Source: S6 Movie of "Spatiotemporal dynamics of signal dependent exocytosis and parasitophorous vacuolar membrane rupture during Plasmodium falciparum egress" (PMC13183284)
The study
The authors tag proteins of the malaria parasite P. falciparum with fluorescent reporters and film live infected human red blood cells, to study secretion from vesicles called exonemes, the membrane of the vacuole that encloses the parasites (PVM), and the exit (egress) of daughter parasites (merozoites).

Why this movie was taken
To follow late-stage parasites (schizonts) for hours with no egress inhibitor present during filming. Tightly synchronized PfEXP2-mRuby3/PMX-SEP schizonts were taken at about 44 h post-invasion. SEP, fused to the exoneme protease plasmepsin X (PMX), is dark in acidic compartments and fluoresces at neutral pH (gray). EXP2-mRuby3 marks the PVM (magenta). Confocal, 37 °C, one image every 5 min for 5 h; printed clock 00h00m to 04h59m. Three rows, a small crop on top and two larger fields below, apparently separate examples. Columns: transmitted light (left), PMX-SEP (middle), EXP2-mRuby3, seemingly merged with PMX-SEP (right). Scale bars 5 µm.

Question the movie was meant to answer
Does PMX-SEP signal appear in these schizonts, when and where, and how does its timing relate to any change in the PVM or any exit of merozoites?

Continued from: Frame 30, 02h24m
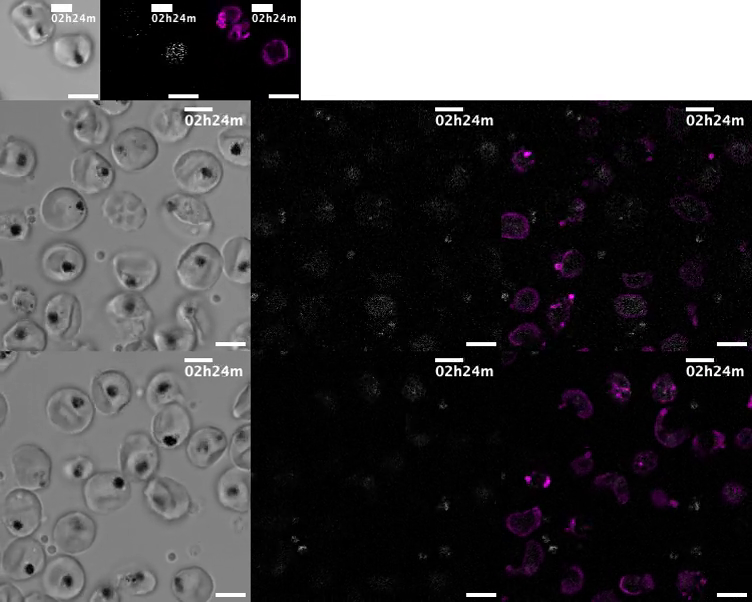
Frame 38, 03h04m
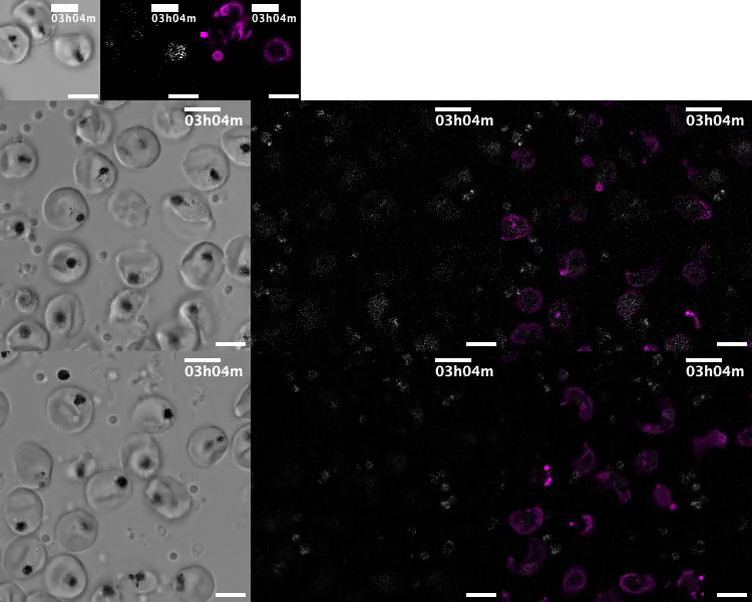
Three lower-field schizonts complete egress, the first seen here from cells followed beforehand. One near the field edge goes first: at 02h24m it holds faint PMX-SEP grains inside a rounded EXP2 outline; at 02h29m that outline is nearly gone while grains remain and its red cell is still closed; by 02h34m the host has disappeared and a few small bodies lie around. In the neighbouring pair, one schizont still has EXP2 at 02h34m but only specks at 02h39m. At 02h44m it remains, still grainy with PMX-SEP, inside a closed and now rounded red cell, and by 02h49m the host has opened, leaving a compact haemozoin remnant among EXP2-negative bodies. Its partner keeps a rounded EXP2 outline at 02h39m and is gone by 02h44m, so both of its final steps fall within one interval.

PMX exposure, then PVM breakdown, then red-cell opening is therefore the order wherever the steps can be separated, with roughly 5–15 minutes between the two ruptures in the best-resolved cell. The pair was faintly grainy long before these fast steps, so early unmasking is plausible, though its signal grew little.

The small-crop and brightest upper-field schizonts keep their PMX-SEP puncta inside EXP2 rims, so visible PMX alone does not force immediate rupture. SUB1 activity or a later PKG–calcium step may be limiting.

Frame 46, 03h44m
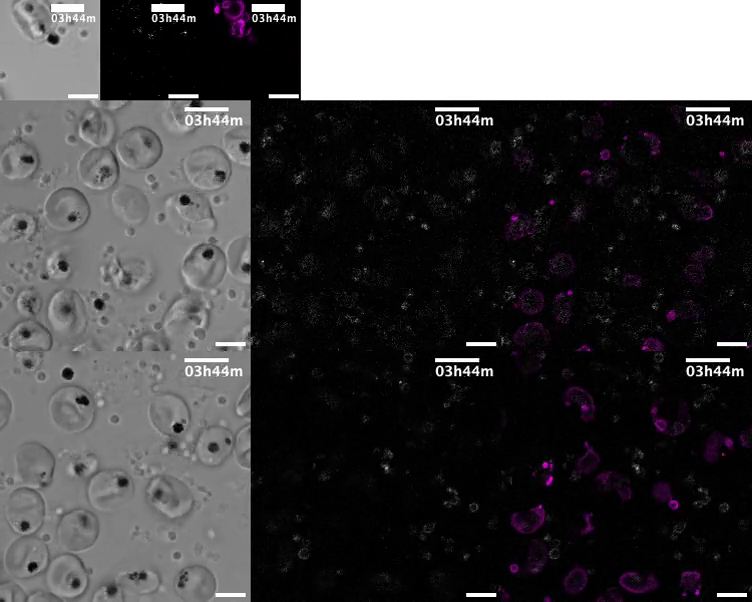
Several followed schizonts complete egress, and the small crop shows the order best. At 03h09m PMX-SEP puncta fill the parasite inside a closed EXP2 ring. By 03h14m only an arc of EXP2 about half the ring remains, and by 03h19m a faint EXP2 haze spreads through the still-closed, rounded red cell while PMX-SEP puncta persist. By 03h24m the host is gone, leaving haemozoin and a few small bodies. PVM breakdown therefore precedes red-cell opening by about 5–15 minutes, and comes about an hour or more after PMX became obvious. In other work SUB1 is discharged only minutes before egress (PMC4024747), so a late PKG–calcium step or slow SUB1 activation could set the longer delay here.

The brightest upper-field schizont keeps an EXP2 rim at 03h09m and has burst by 03h14m; a grainy neighbour at the field edge follows by 03h24m. A lower-field schizont with PMX-SEP no stronger than non-egressing neighbours loses nearly all its EXP2 by 03h19m while its host is rounded and closed, then is gone by 03h24m, so weak or out-of-focus signal may be missed.

Another upper-field host shrinks abruptly around its haemozoin yet keeps a grainy EXP2 disc, suggesting premature lysis. Merozoites cling to a nearby infected, distorted cell; invasion is not established.

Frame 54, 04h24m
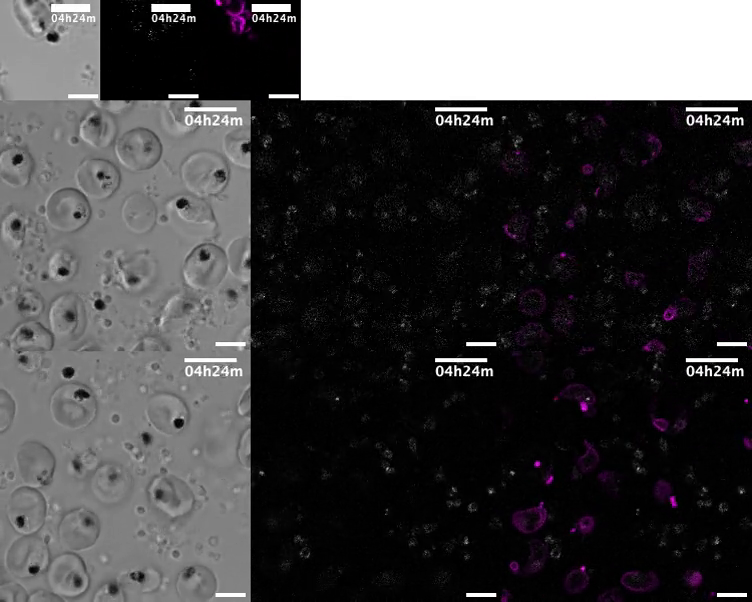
The fast wave of egress appears to have passed: no followed schizont shows PMX-SEP filling its vacuole, EXP2 loss and a merozoite burst in this interval. Most remaining infected cells keep compact haemozoin, EXP2 rims or crescents and near-background PMX-SEP, so they are probably less mature or stalled. This fits the earlier sequence, though dim reporter cannot be excluded.

Merozoites from earlier egress linger in both fields as PMX-SEP-positive, EXP2-negative bodies, so some PMX stays with them at neutral pH. In other work they lose invasive ability within minutes at 37 °C, so most are probably spent; no invasion is evident. The distorted red cell they clung to collapses further, perhaps through damage.

In the lower field, an infected cell with two pigment bodies is still in place at 04h19m and gone at 04h24m, without a PMX-SEP rise or merozoite cluster, favouring detachment over egress. Another becomes paler from about 04h04m as its EXP2 dims to a patch, suggesting lysis or defocus. A PMX-SEP point in the crescent-bearing cell lies close to its haemozoin, making pigment-associated autofluorescence plausible.

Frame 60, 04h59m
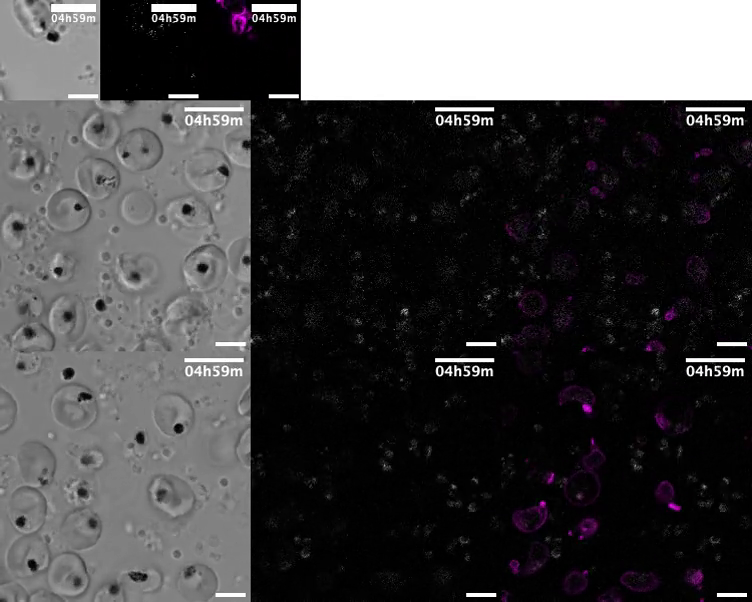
The fast wave does not restart: no followed schizont fills with PMX-SEP, loses its PVM and releases merozoites. Infected cells still in place mostly keep EXP2 rims with near-background PMX-SEP. In two upper-field cells, haemozoin shifts between loose grains and compact clumps, so the crystals are still mobile and these parasites may be younger.

The lower-field cell that had paled is gone by 04h29m. Nearby, a thin EXP2 ring about 6 µm wide appears around pigment, with no clear red cell, and persists to the end. If it is the same parasite, its PVM swelled and outlasted its host, favouring lysis over egress; drift prevents certainty. Merozoites linger as grainy PMX-SEP bodies, and one cluster's brightening beside the collapsed cell could be focus.

Overall, the clearest examples place visible PMX-SEP before EXP2 loss, then red-cell opening. Puncta cannot separate release from pre-fusion neutralisation, and five-minute sampling leaves the last steps coarse.

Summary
*P. falciparum* schizonts divide into merozoites inside two membranes, the PVM and the host red cell's own. In other work, PKG and calcium signalling drives exonemes to release PMX and SUB1, which leads to rupture of both. For the first hour, the schizonts held: host cells stayed closed, EXP2 outlined the vacuoles and PMX-SEP stayed near background. From about 01h04m, a few parasites became faintly grainy. By 02h24m, the small-crop schizont held distinct PMX-SEP puncta inside a closed EXP2 ring, and an upper-field schizont had also brightened. Egress of followed cells began in the lower field: one near the edge lost its PVM by 02h29m and its host by 02h34m. Of the neighbouring pair, one lost its PVM by 02h39m but stayed in a closed red cell until after 02h44m, opening by 02h49m; its partner went between 02h39m and 02h44m. The brightest upper-field schizont burst between 03h09m and 03h14m. The small-crop PVM was reduced to an arc by 03h14m and a haze by 03h19m inside a closed, rounded red cell, which had emptied by 03h24m. After that wave, no clear egress was seen. Many parasites kept dim PMX-SEP and EXP2 outlines, so they were probably younger or stalled, while merozoites and haemozoin accumulated around them.

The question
Partly answered. PMX-SEP does appear without inhibitor, as grains or puncta across the parasite, within a still-present PVM. The small-crop schizont shows the order best: near background at 00h44m, about fivefold brighter inside an EXP2 ring from 02h24m to 03h09m, PVM broken by 03h14m and the host gone by 03h24m. The lower-field cells agree on PVM breakdown before red-cell opening, though their PMX-SEP rose little. Clearly visible PMX can therefore precede PVM breakdown by about an hour or more, and red-cell opening follows within about 15 minutes. In other work SUB1 is discharged minutes before egress (PMC4024747), so either PMX exposure starts earlier or unmasking precedes full discharge. In the study's companion recording with PKG blocked by ML10, PMX-SEP stays flat for five hours and no schizont there shows a merozoite burst, which ties the rise to PKG signalling. The movie still cannot separate release from neutralisation before fusion, and five-minute sampling blurs the last steps. Signal on haemozoin or confined to one spot should not be counted as secretion. One schizont apparently egressed with PMX-SEP no brighter than its neighbours, so dim or out-of-focus signal may be missed.

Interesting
1. Merozoites seem to keep PMX-SEP after egress: EXP2-negative bodies stay grainy to 04h59m. PMX may remain bound to their surface or in neutralised vesicles. Moderately sure; some bodies could be autofluorescent debris. Test: compare untagged parasites, pulse external acid to quench surface SEP, and co-stain a merozoite surface protein.

2. Red cells round after PVM breakdown but before opening: one of the lower-field pair at 02h44m, and the small-crop cell and a weakly labelled lower-field cell at 03h19m. This could mean that vacuole contents reach and loosen the host cytoskeleton. Tentative, from three cells. Test: film spectrin and host membrane at seconds per frame, with and without the cysteine protease inhibitor E-64, which blocks red-cell opening.

3. Some host cells apparently lyse without a PMX-SEP rise or merozoite burst (by 00h54m; 04h29m). In the later case, a swollen EXP2 ring persists without a clear host until 04h59m, suggesting that a PVM not acted on by egress proteases can survive host lysis. Low confidence, because drift could confuse cell identity. Test: lyse hosts by osmotic shock with PMX inhibited, and track individual PVMs.

